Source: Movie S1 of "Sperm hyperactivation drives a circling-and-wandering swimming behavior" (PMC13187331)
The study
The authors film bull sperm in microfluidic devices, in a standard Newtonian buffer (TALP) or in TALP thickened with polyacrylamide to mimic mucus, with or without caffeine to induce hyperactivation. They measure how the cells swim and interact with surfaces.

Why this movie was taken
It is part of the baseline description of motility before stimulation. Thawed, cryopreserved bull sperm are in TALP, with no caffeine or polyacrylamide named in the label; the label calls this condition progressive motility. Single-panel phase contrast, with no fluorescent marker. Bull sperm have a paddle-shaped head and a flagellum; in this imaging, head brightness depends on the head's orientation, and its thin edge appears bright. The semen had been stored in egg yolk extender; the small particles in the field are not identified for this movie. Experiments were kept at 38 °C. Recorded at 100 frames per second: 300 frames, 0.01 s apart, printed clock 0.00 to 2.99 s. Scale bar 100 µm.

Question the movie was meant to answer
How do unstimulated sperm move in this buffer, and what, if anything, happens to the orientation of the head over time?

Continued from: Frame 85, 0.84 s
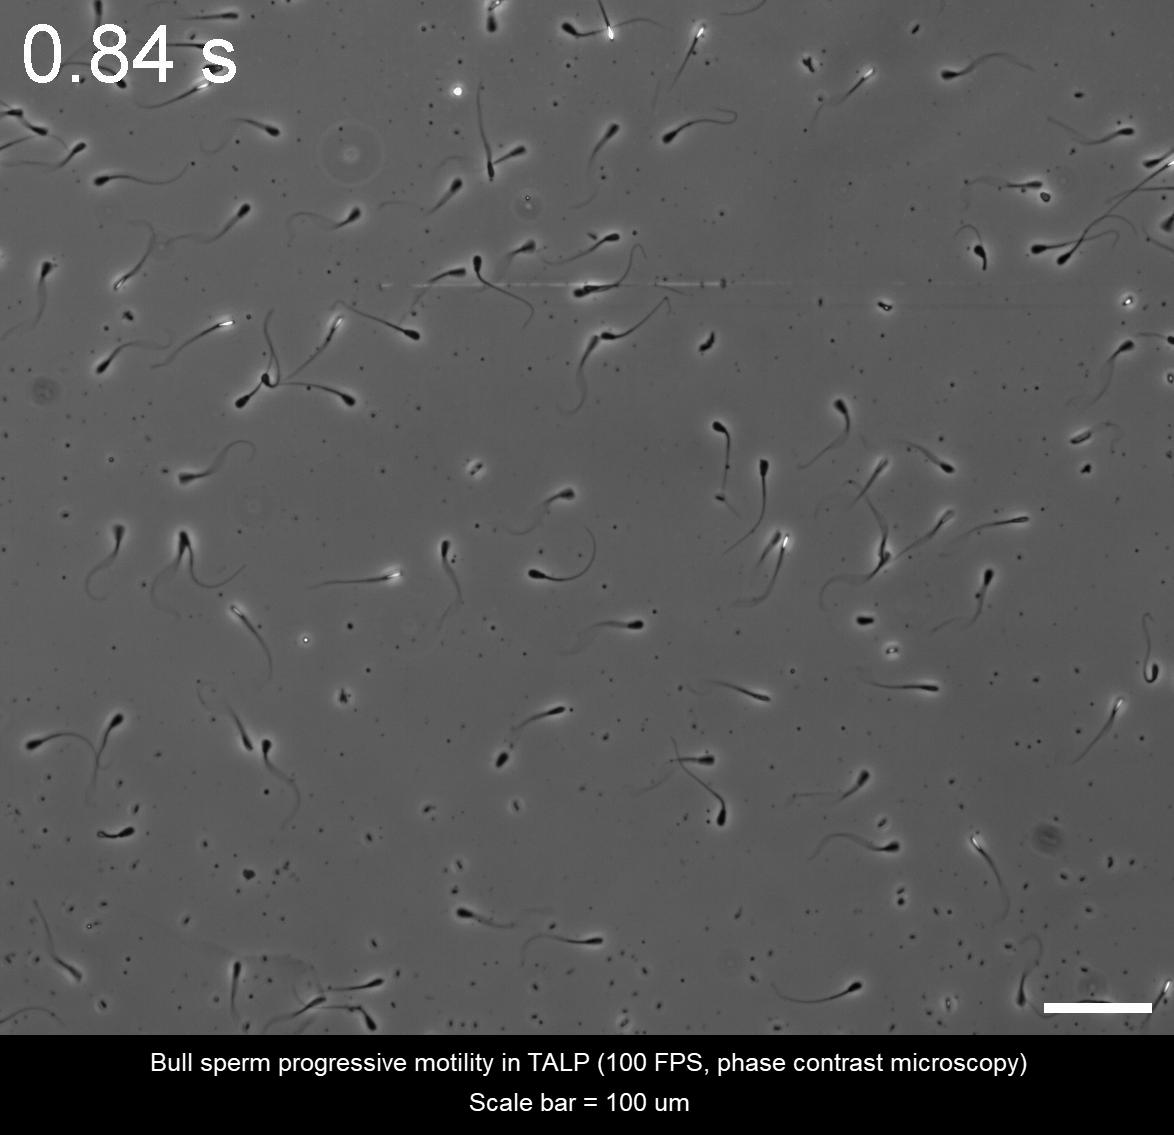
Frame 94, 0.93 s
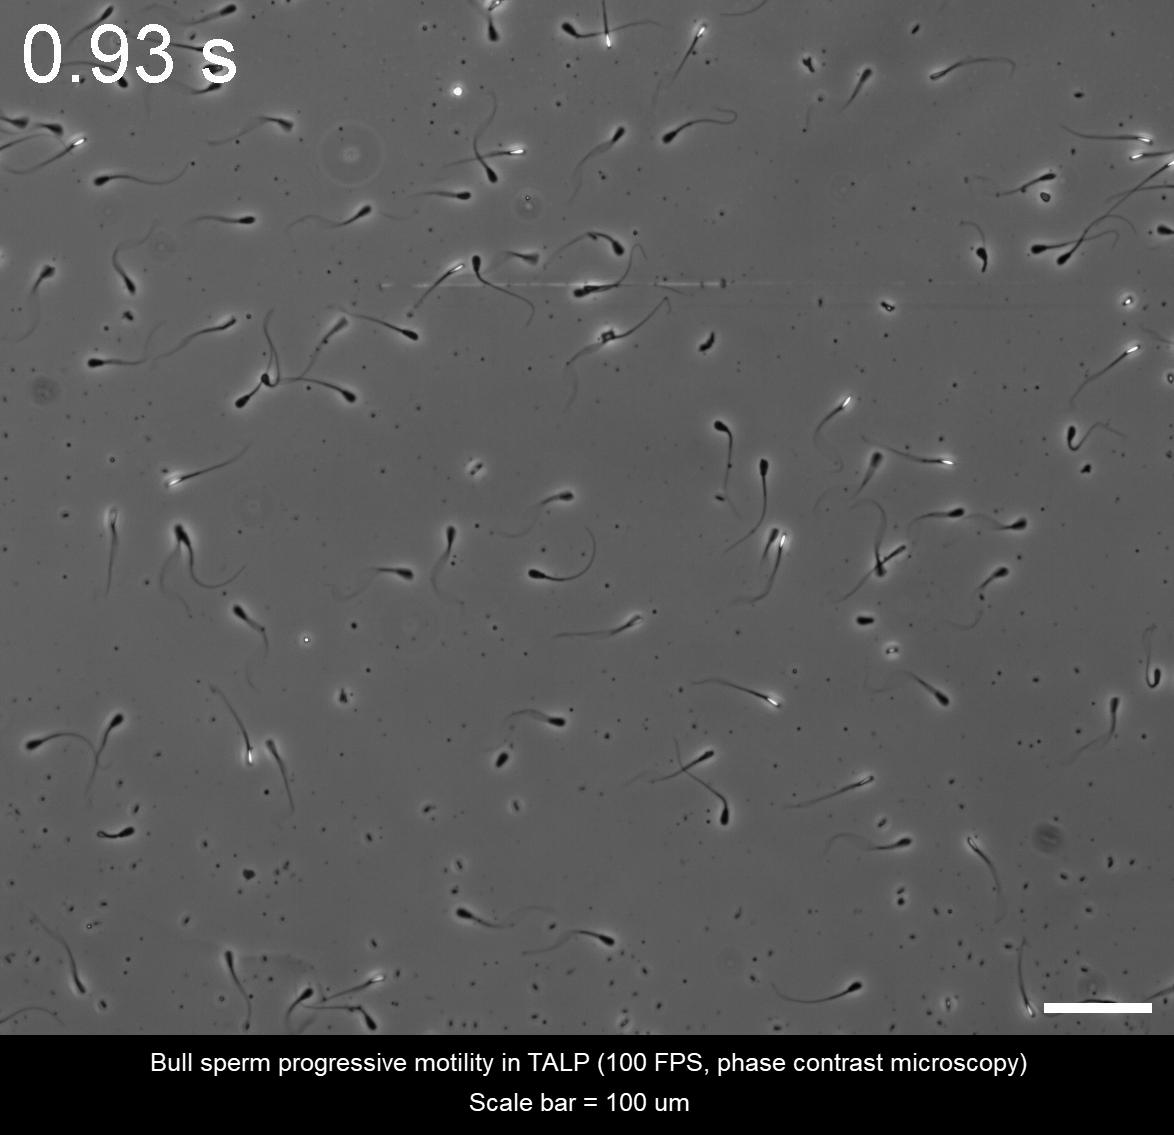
The free sperm keep tying roll to head swing, showing a face toward the ends of the swing and an edge between them. The cell beside the joined cluster lies dark and shallow at 0.86-0.87 s, narrows to its edge at 0.90 s, is dark and steep at 0.92 s, then edge-on again at 0.93 s. Two edge views per swing cycle fit one whole roll per swing, but also rocking between opposite faces through the same edge.

Nearby swimmers repeat edge views every 50-70 ms, while several across the field gain 10-15 µm. One cell instead pivots almost in place: its head swings from sideways to the opposite diagonal and flashes once on the way, so strong bending near the neck probably turns it more than it drives it forward.

At left, the face-on swimmer is sliding past the inert sperm with the S-shaped tail. Their heads overlap and both stay dark, but only the swimmer's flagellum is beating. Contact is not what stops its roll, because it showed no edge for more than half a second before arriving.

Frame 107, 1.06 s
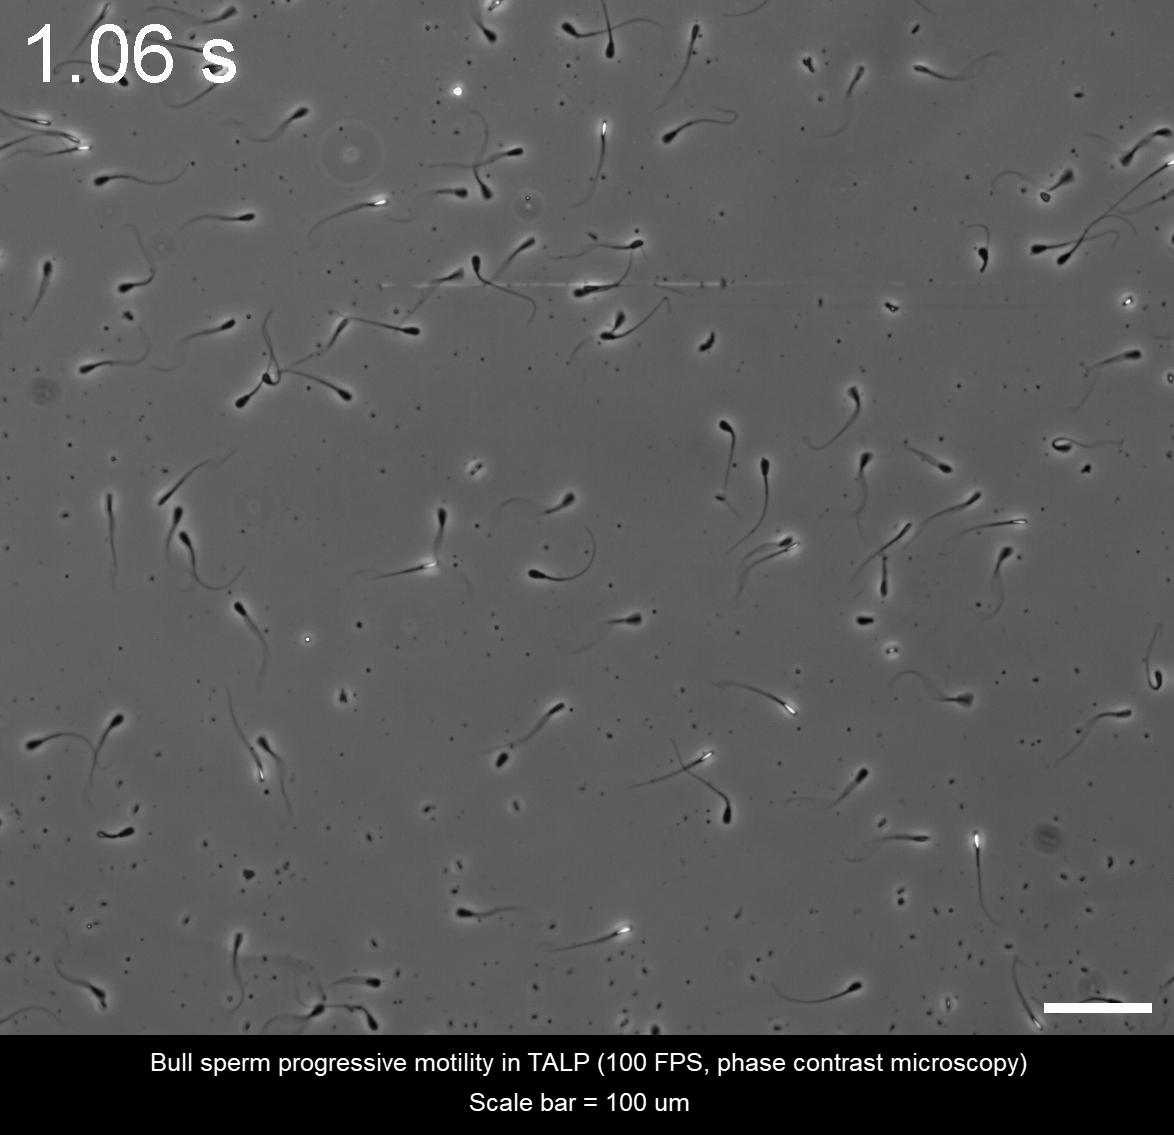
A sperm with a sharply bent tail turns its head over too, showing that a bent flagellum can still reorient a cell. Near the right edge, its head is dark at 0.93-0.95 s, ring-like at 0.97 s, bright at 1.00 s and dark again at 1.06 s, while the cell creeps forward at only about 50 µm/s. It moves against the drift of suspended particles, so a partly working axoneme must be driving it; my grouping of hooked cells with inert ones was too broad.

Left of centre, the face-on swimmer has pulled about 20 µm clear of the inert S-tailed sperm, so the two only crossed. Its head is still dark with no edge view, at about its earlier pace.

Ordinary swimmers keep their own rhythms: of two neighbours right of centre, one shows its edge at 0.97 and 1.04 s, the other at 0.95, 1.00 and 1.06 s. A swimmer below them advances about 24 µm, edge-on at 0.97 s and dark afterwards when sampled; brief edge views could be missed for that cell. The C-shaped cell remains unchanged.

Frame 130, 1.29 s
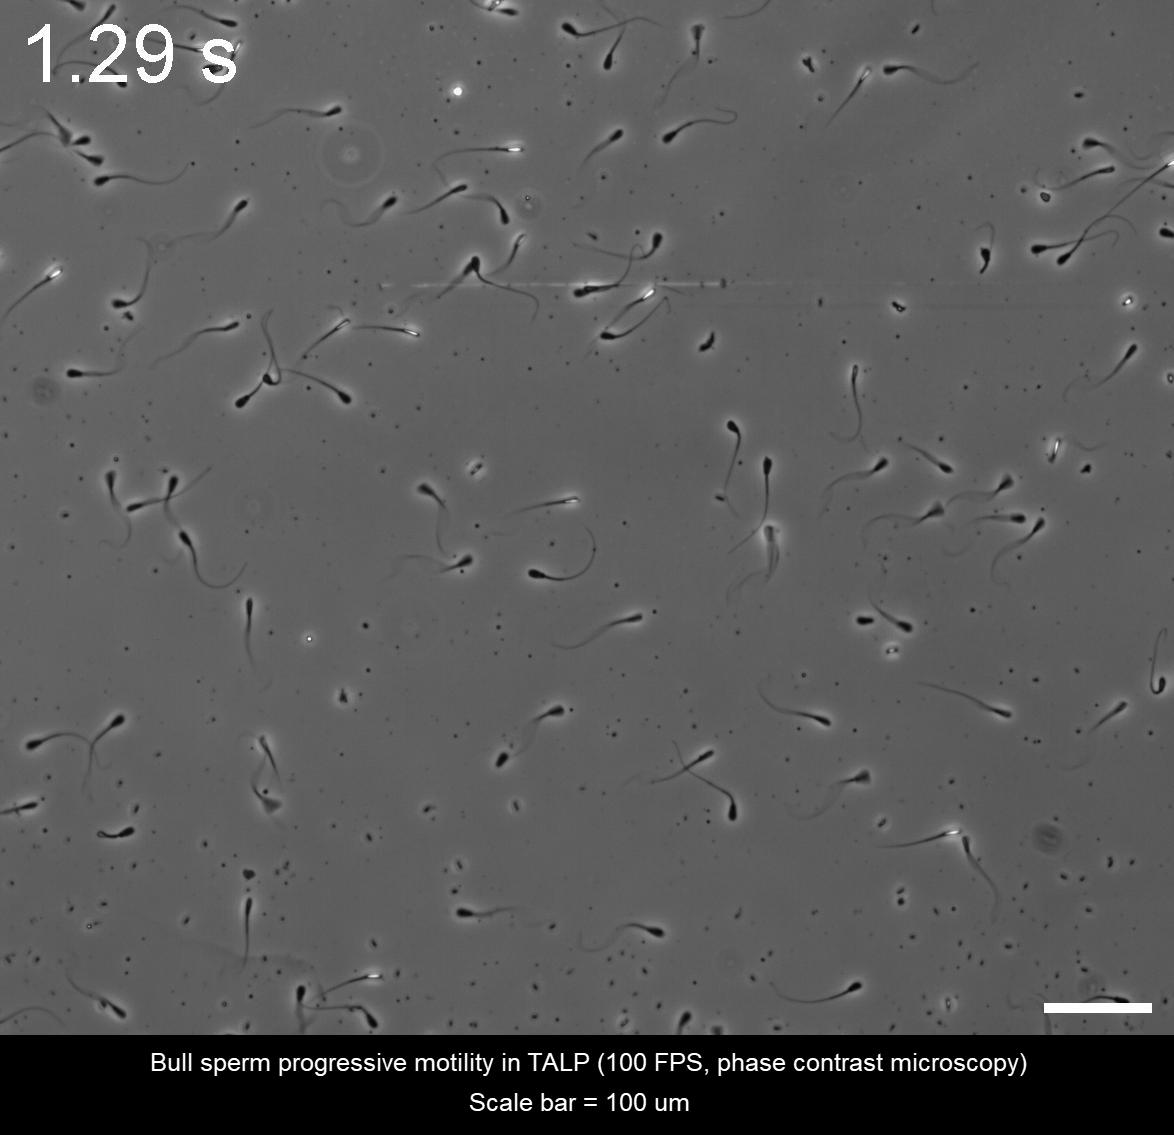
The progressive sperm keep rolling or rocking while they travel, and neighbours meet the same conditions with different results. Below the close pair, one swimmer advances about 35 µm (roughly 150 µm/s) and shows its edge regularly, at 1.06, 1.12, 1.18 and 1.25 s. Another swims past an immobile dark body, probably a loose head, showing its edge at 1.21 s and its broad side again afterwards.

The close pair swings together without advancing, yet one head is edge-on at 1.18 and 1.21 s while the other stays dark. Contact or nearby flow may coordinate their swing, but the heads need not share a roll angle.

The bent-tailed cell near the right edge is edge-on again at 1.18 and 1.29 s, so its turnover repeats as it creeps on at about 50 µm/s. The C-shaped cell remains inert. At left, the face-on swimmer gains nearly 30 µm (roughly 130 µm/s) and again shows no edge, now for more than a second. It keeps one face toward the viewer while flashing swimmers close by turn every 60-70 ms. For the flashing cells, full rolling remains unproven.

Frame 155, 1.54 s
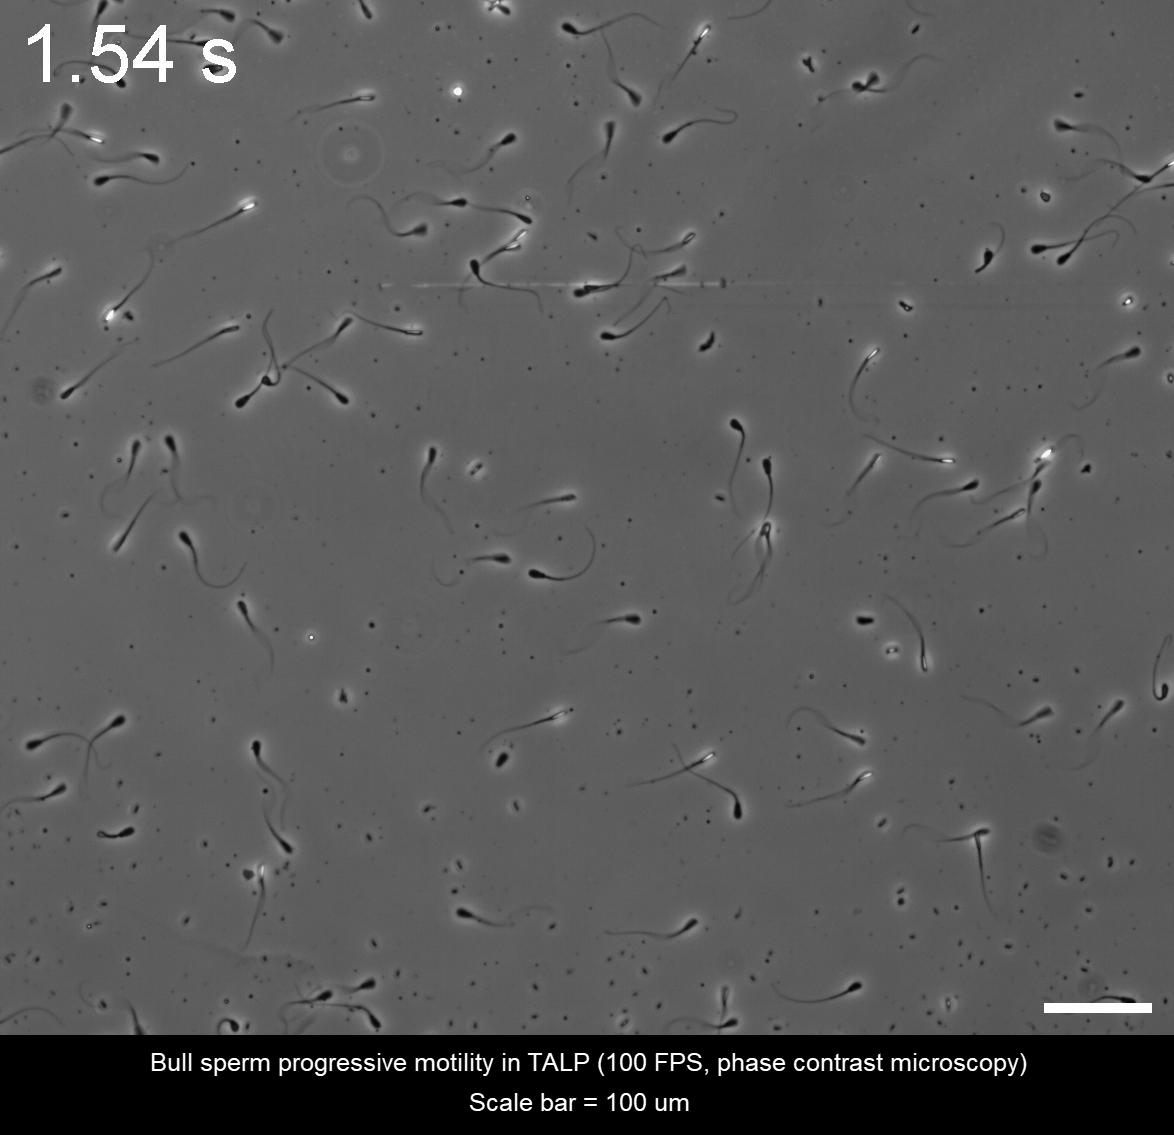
Nearly all motile sperm keep turning their heads whether or not their waves carry them forward. Left of centre, three cells that lay close together at 1.29 s separate along different headings, the fastest gaining about 40 µm (roughly 155 µm/s), so they had crossed without adhering. One shows its edge at 1.37, 1.44 and 1.50 s and another at 1.34, 1.41 and 1.48 s. The third is the face-on swimmer, dark in every view although it swims right among its flashing neighbours. The medium is the same for all three, so the difference lies in the cell, probably in how far its beat leaves one plane.

A swimmer passing behind the C-shaped cell gains about 35 µm, edge-on at 1.42 and 1.50 s and dark at 1.46 s. Above the trio, two sperm beat with both tails ending at one faint round body, and barely advance. The lower head is edge-on at 1.33 s, and both are edge-on with nearly straight tails at 1.54 s. If the tips are truly held, repeated full rolls would twist the flagella unless the attachment swivels, so rocking is plausible for these two; free swimmers may differ.

The C-shaped cell remains inert.

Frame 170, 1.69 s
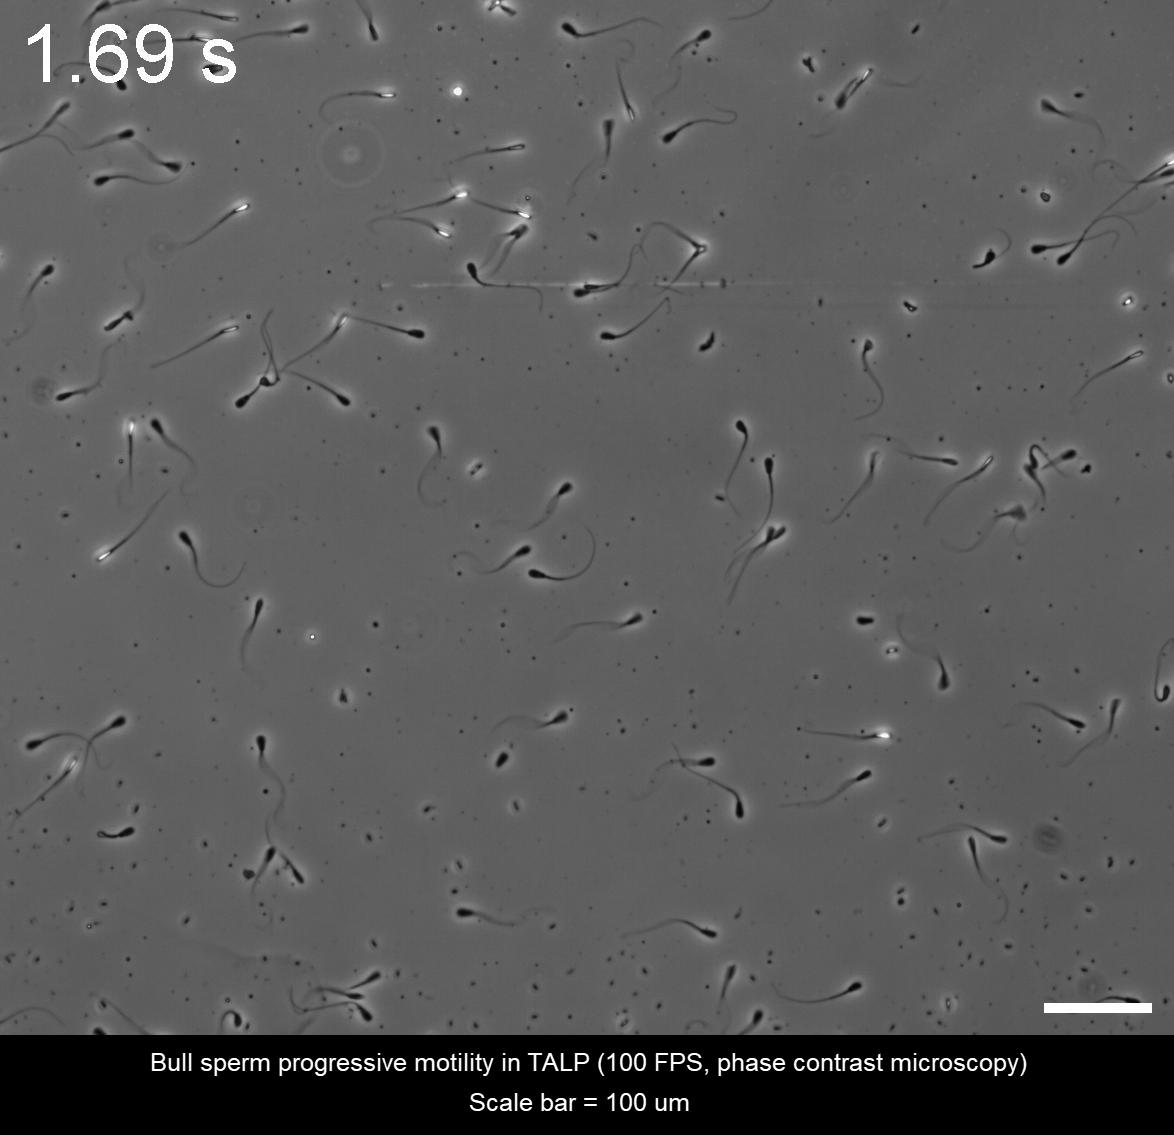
The motile sperm keep cycling between face and edge while advancing, with no loss of pace. Two swimmers at the lower right gain about 23 and 20 µm (roughly 130-150 µm/s); the first shows its edge at 1.56, 1.62 and 1.69 s, the second at 1.59 and 1.64 s.

Above the joined cluster, three neighbours within about 60 µm turn edge-on together at 1.56 and 1.69 s and look narrow at 1.62 s, with dark heads between. Flow between close flagella may be pulling their beats into phase, but similar frequencies could coincide by chance. Another close pair shows no such match: one head is edge-on at 1.56 and 1.69 s while its partner stays dark.

Of the two sperm I described as held at the round body, the lower one's visible tail now curves away from it, so my argument that attachment favours rocking weakens. The C-shaped cell remains inert. The face-on swimmer at left still shows no edge and keeps curving to its left, while rolling versus rocking stays open for the others.

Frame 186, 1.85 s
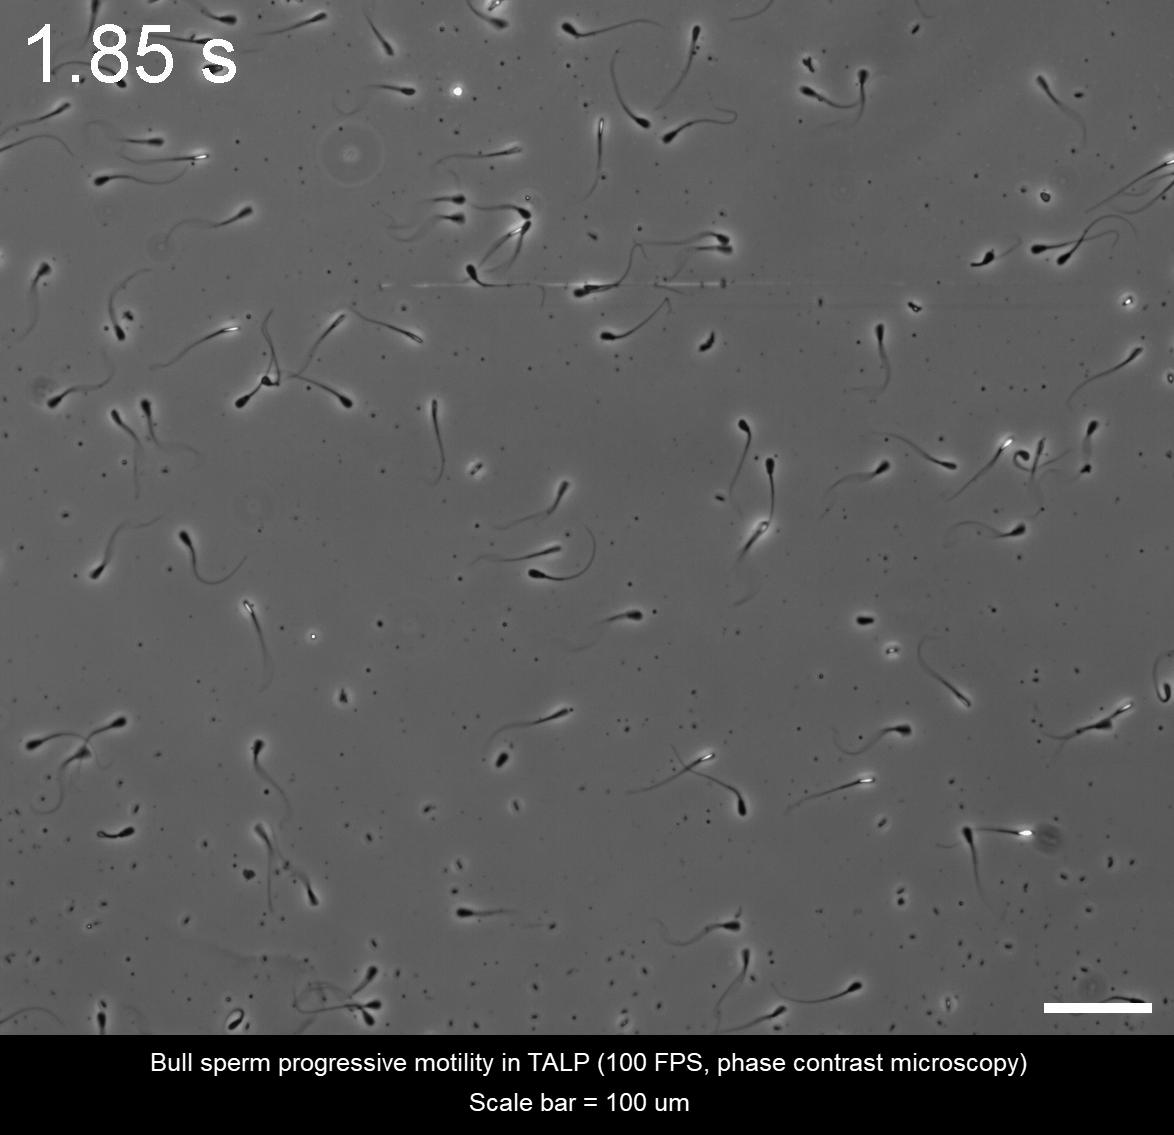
The free sperm still couple roll to head swing while travelling, now clearest in a progressive cell. At right, the swimmer approaching a coiled-tail sperm shows its edge on the diagonal at 1.69, 1.74 and 1.85 s, a narrow head at 1.80 s, and broad dark faces when steep at 1.77 s and shallow at 1.82 s. It gains about 24 µm (roughly 150 µm/s), so the 50-60 ms rhythm probably accompanies normal propulsion. One whole roll per swing cycle or rocking between two faces would both give this pattern.

Below it, another swimmer is narrow at 1.72 and 1.85 s and dark at several moments between as it advances. In contrast, a cell beside the crossed pair at lower right flashes at 1.80 and 1.85 s with almost no net travel, again separating reorientation from progress.

The C-shaped cell remains inert. The face-on swimmer at left keeps advancing at roughly 130 µm/s, its head swinging with each beat but never showing its edge, so it swings without rolling.

